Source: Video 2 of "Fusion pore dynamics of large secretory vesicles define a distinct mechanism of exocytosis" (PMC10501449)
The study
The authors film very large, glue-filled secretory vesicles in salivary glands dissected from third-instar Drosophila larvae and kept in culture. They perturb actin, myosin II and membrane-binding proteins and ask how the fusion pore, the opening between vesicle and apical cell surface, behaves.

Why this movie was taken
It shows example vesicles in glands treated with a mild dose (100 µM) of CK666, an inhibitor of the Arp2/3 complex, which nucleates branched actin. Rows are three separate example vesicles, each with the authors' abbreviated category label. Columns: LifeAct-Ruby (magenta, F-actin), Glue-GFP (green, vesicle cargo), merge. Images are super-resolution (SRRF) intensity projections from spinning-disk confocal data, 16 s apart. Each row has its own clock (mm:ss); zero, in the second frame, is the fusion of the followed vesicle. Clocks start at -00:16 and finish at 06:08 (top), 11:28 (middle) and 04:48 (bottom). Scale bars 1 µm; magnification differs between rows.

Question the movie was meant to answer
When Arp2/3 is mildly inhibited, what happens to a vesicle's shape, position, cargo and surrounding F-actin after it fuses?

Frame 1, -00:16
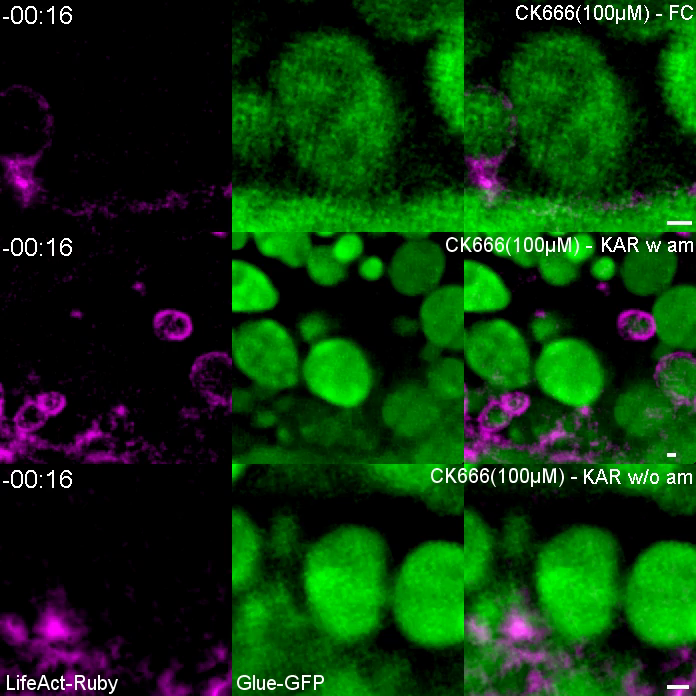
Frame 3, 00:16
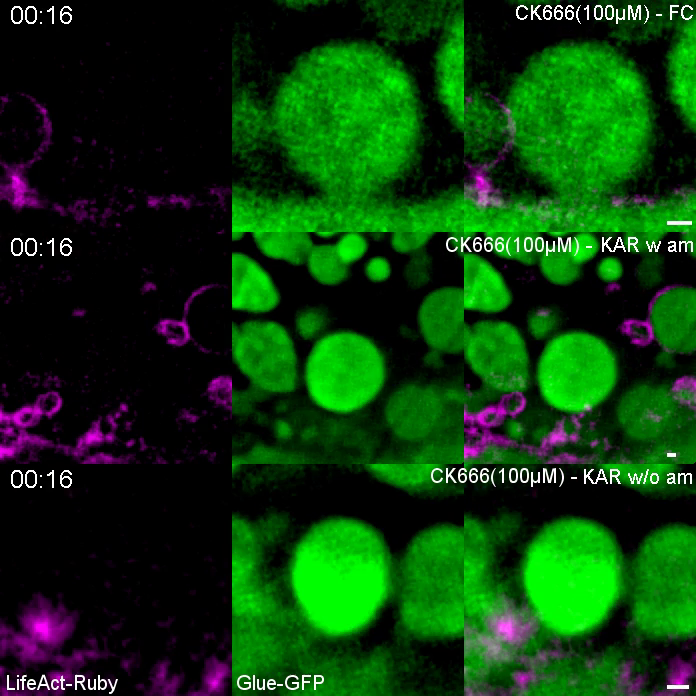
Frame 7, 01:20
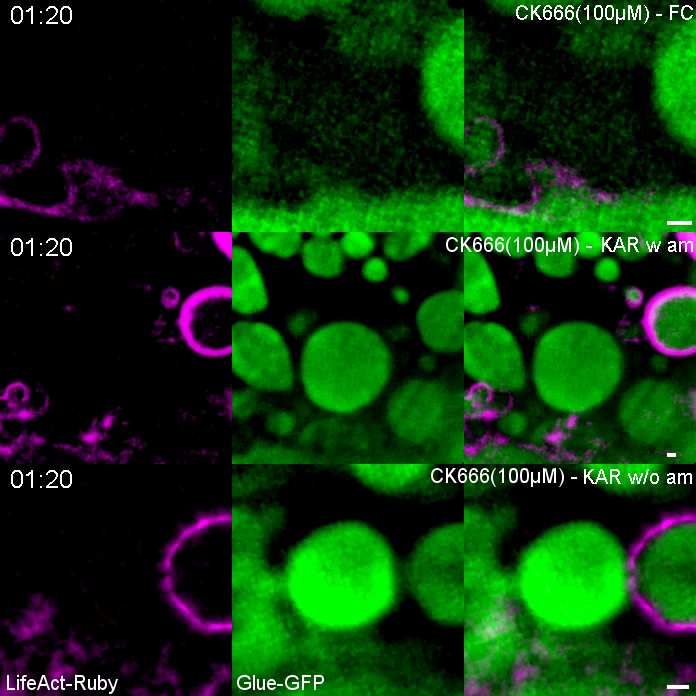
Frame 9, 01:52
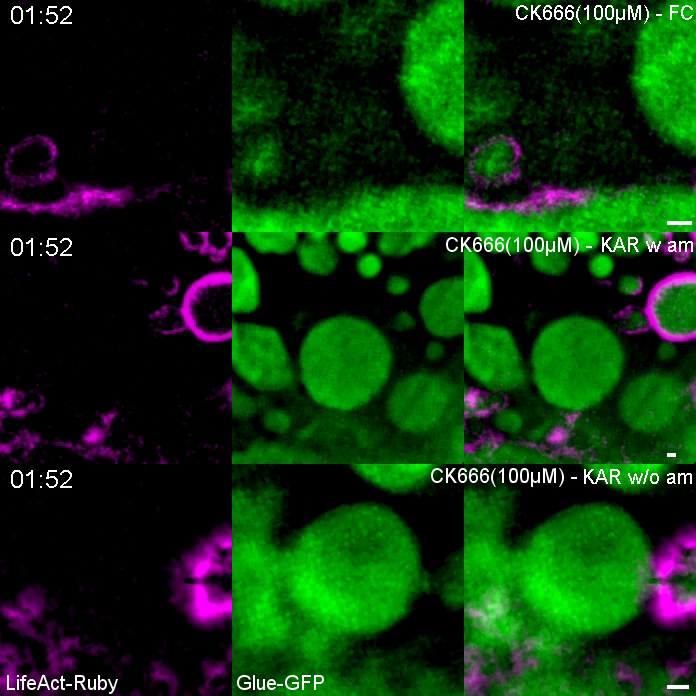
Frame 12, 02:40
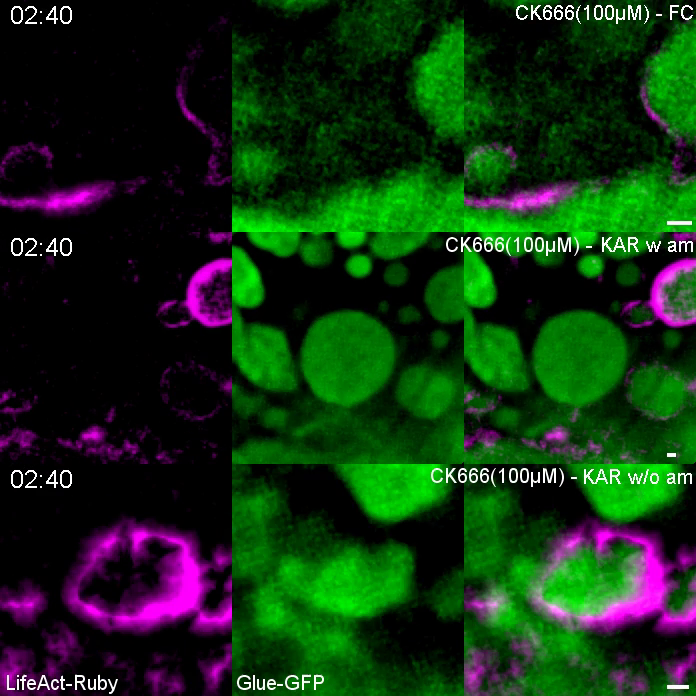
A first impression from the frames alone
A small coated vesicle stays attached to the stalled large one and could be its outlet. Seen: a small LifeAct ring is already present at -00:16, before the large neighbour gains its shell at 00:16. It then stays against the lumen-facing flank of that neighbour through most or all of the movie, while the large vesicle keeps its coat and cargo. The notes do not explain this ring. Inference: the large vesicle, which sits far from the visible lumen, may have fused with the small, already fused vesicle (compound exocytosis). Its coat cues would arrive through that vesicle, and its cargo would have to leave through a small, squeezed outlet, which would explain an eleven-minute stall. Simple contact in projection is possible.

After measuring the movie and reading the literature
Small actin-coated vesicle stays beside a larger one
In one pair of vesicles in a fly salivary gland with mildly blocked branched actin, a small vesicle already wrapped in actin stays against a large one that gains its own coat seconds later and then appears to shrink over eleven minutes, but nothing in the film shows that cargo passes through the small one.

The tests that would decide this finding (separate z-planes, luminal dextran, photobleaching) cannot be run on a projected movie. Those that could be run do not support a shared outlet.

What is seen is one pair, in one movie. A small actin-coated vesicle is a closed LifeAct shell before its large neighbour has any coat (frames 1-2), touches the new coat at 00:16, and was found on its flank in 43 of 43 frames from 3 to 45. The field drifts as a whole, but the ring's steps also follow the near edge of the large vesicle (0.82 and 0.87, against 0.28 and -0.10 for one uncoated vesicle). The measure favours the ring by its design, and raw x positions separate the two poorly. Contact or adhesion is likely, not proved.

Two descriptions need correction. The ring sits on the left flank, only partly towards the lumen. And the large vesicle does not plainly hold its cargo: its GFP height falls from about 65 to 38 pixels and it becomes pear-shaped, narrow end at the ring. Its dimming resembles that of unfused vesicles. Slow release or a change of plane would both fit.

Is the ring its outlet? For: order of coating, long proximity, pear shape, and a passing rise of glue signal in the ring at frames 9-13, which focus could also cause. Against: a dark gap separates the cargo pools in 34 of 34 measurable frames, the coat between looks unbroken, and the ring empties while the large vesicle stays bright. The gap could not be measured in frames 7-15, the very time of the rise. A sub-resolution pore is not excluded.

The 500 uM CK666 movie has three look-alike sites, including a stalk-ring-large chain and a ring flanked by two large coats. But touching pairs there are as frequent as crowding predicts: 6 against 7.0 +/- 2.4, and an imperfect automated count gave 1 of 25 new coats touching against 2.95 expected. Compound exocytosis in SNX knockdowns looks different, with open cargo continuity.

Fig. 2A shows this neighbour without comment, and compound exocytosis is tied to BAR-protein knockdowns. Tran et al. saw none after Arp2/3 knockdown. A further rival is a coated lobe left by the large vesicle's own earlier kiss-and-run, though the example of that becomes solid.

Verdict: lasting proximity is real; mechanism untested. Separate neighbours 45%, compound fusion about 25%.

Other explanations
1. Compound exocytosis through the small vesicle, about 25%. For: coated small one first, lasting proximity, pear shape, and a rise of ring GFP from about 38 (f6) to 60-78 (f9-13) as the large one shrinks and dims; V4 stalk-ring-large chain and 'hub' ring with two large coats forming in turn. Against: dark gap 34 of 34 measurable frames, ring emptying, no evident coat gap, chance-level touching in V4, and Tran et al. saw no compound exocytosis on Arp3, Arp2 or WASp knockdown. The GFP rise may be focus: other small vesicles come into view or brighten at frames 6-10.
2. The ring is the contracted coated lobe of an earlier kiss-and-run of the same large vesicle, which then refused, about 15%. For: the paper's own example in this row leaves a small coated remnant at the foot of a large uncoated vesicle that it says fuses again (Fig. 2A). Against: that remnant becomes a solid knob and fades, whereas the ring keeps a cavity. No earlier frames exist, so untested.
3. Overlap in projection without contact, about 15%. For: images are z-projections; V4 touching is at chance; x offsets do not separate ring from the comparison vesicle. Against: correlated step motion and apparently shared border.

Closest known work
Nearest opened: PMC4686765 (Tran et al. 2015, same gland; opened by keyword): compound fusion after latrunculin or cytochalasin, none in controls and none on Arp3, Arp2 or WASp knockdown; it proposes linear actin blocks compound fusion, and concedes residual branched actin could. Left as new: only a lasting small-coated/large-coated pair under 100 uM CK666 (n=1); fusion between them is not shown.
PMC10501449 (opened, source): compound exocytosis in BAR-protein knockdowns, stalled coated vesicles under CK666; no attached coated pair described in the passages read.
PMC3388092 (opened by keyword, mouse pancreas): raises F-actin coats as support for secondary granule fusion.
PMC10038153 (opened by keyword, Swip-1): no passage on compound fusion found.
PMC5681557, PMC7469629 (abstract openings only): compound exocytosis in mast and acinar cells.

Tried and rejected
Hough detection of new coats in V4: 1 of 25 new coats touching v 2.95 expected by chance (p=0.96 for enrichment). It goes against linkage, but it missed small rings of pairs seen by eye, so it is reported and not relied on. Coats were then read by eye from V4 frame 58 and tested against hard discs (6 v 7.0, p=0.72); this static test does not use order of appearance. Coat onset angle at frame 3 is confounded by the ring and by poor circle fits (residual 4-5 px in frames 1-3). Ring mean actin from a check includes the adjoining coat and was replaced by far-side actin. Template tracking showed common drift, so edge-relative motion was used. The bridge measurement failed in frames 1-2 and 7-15.

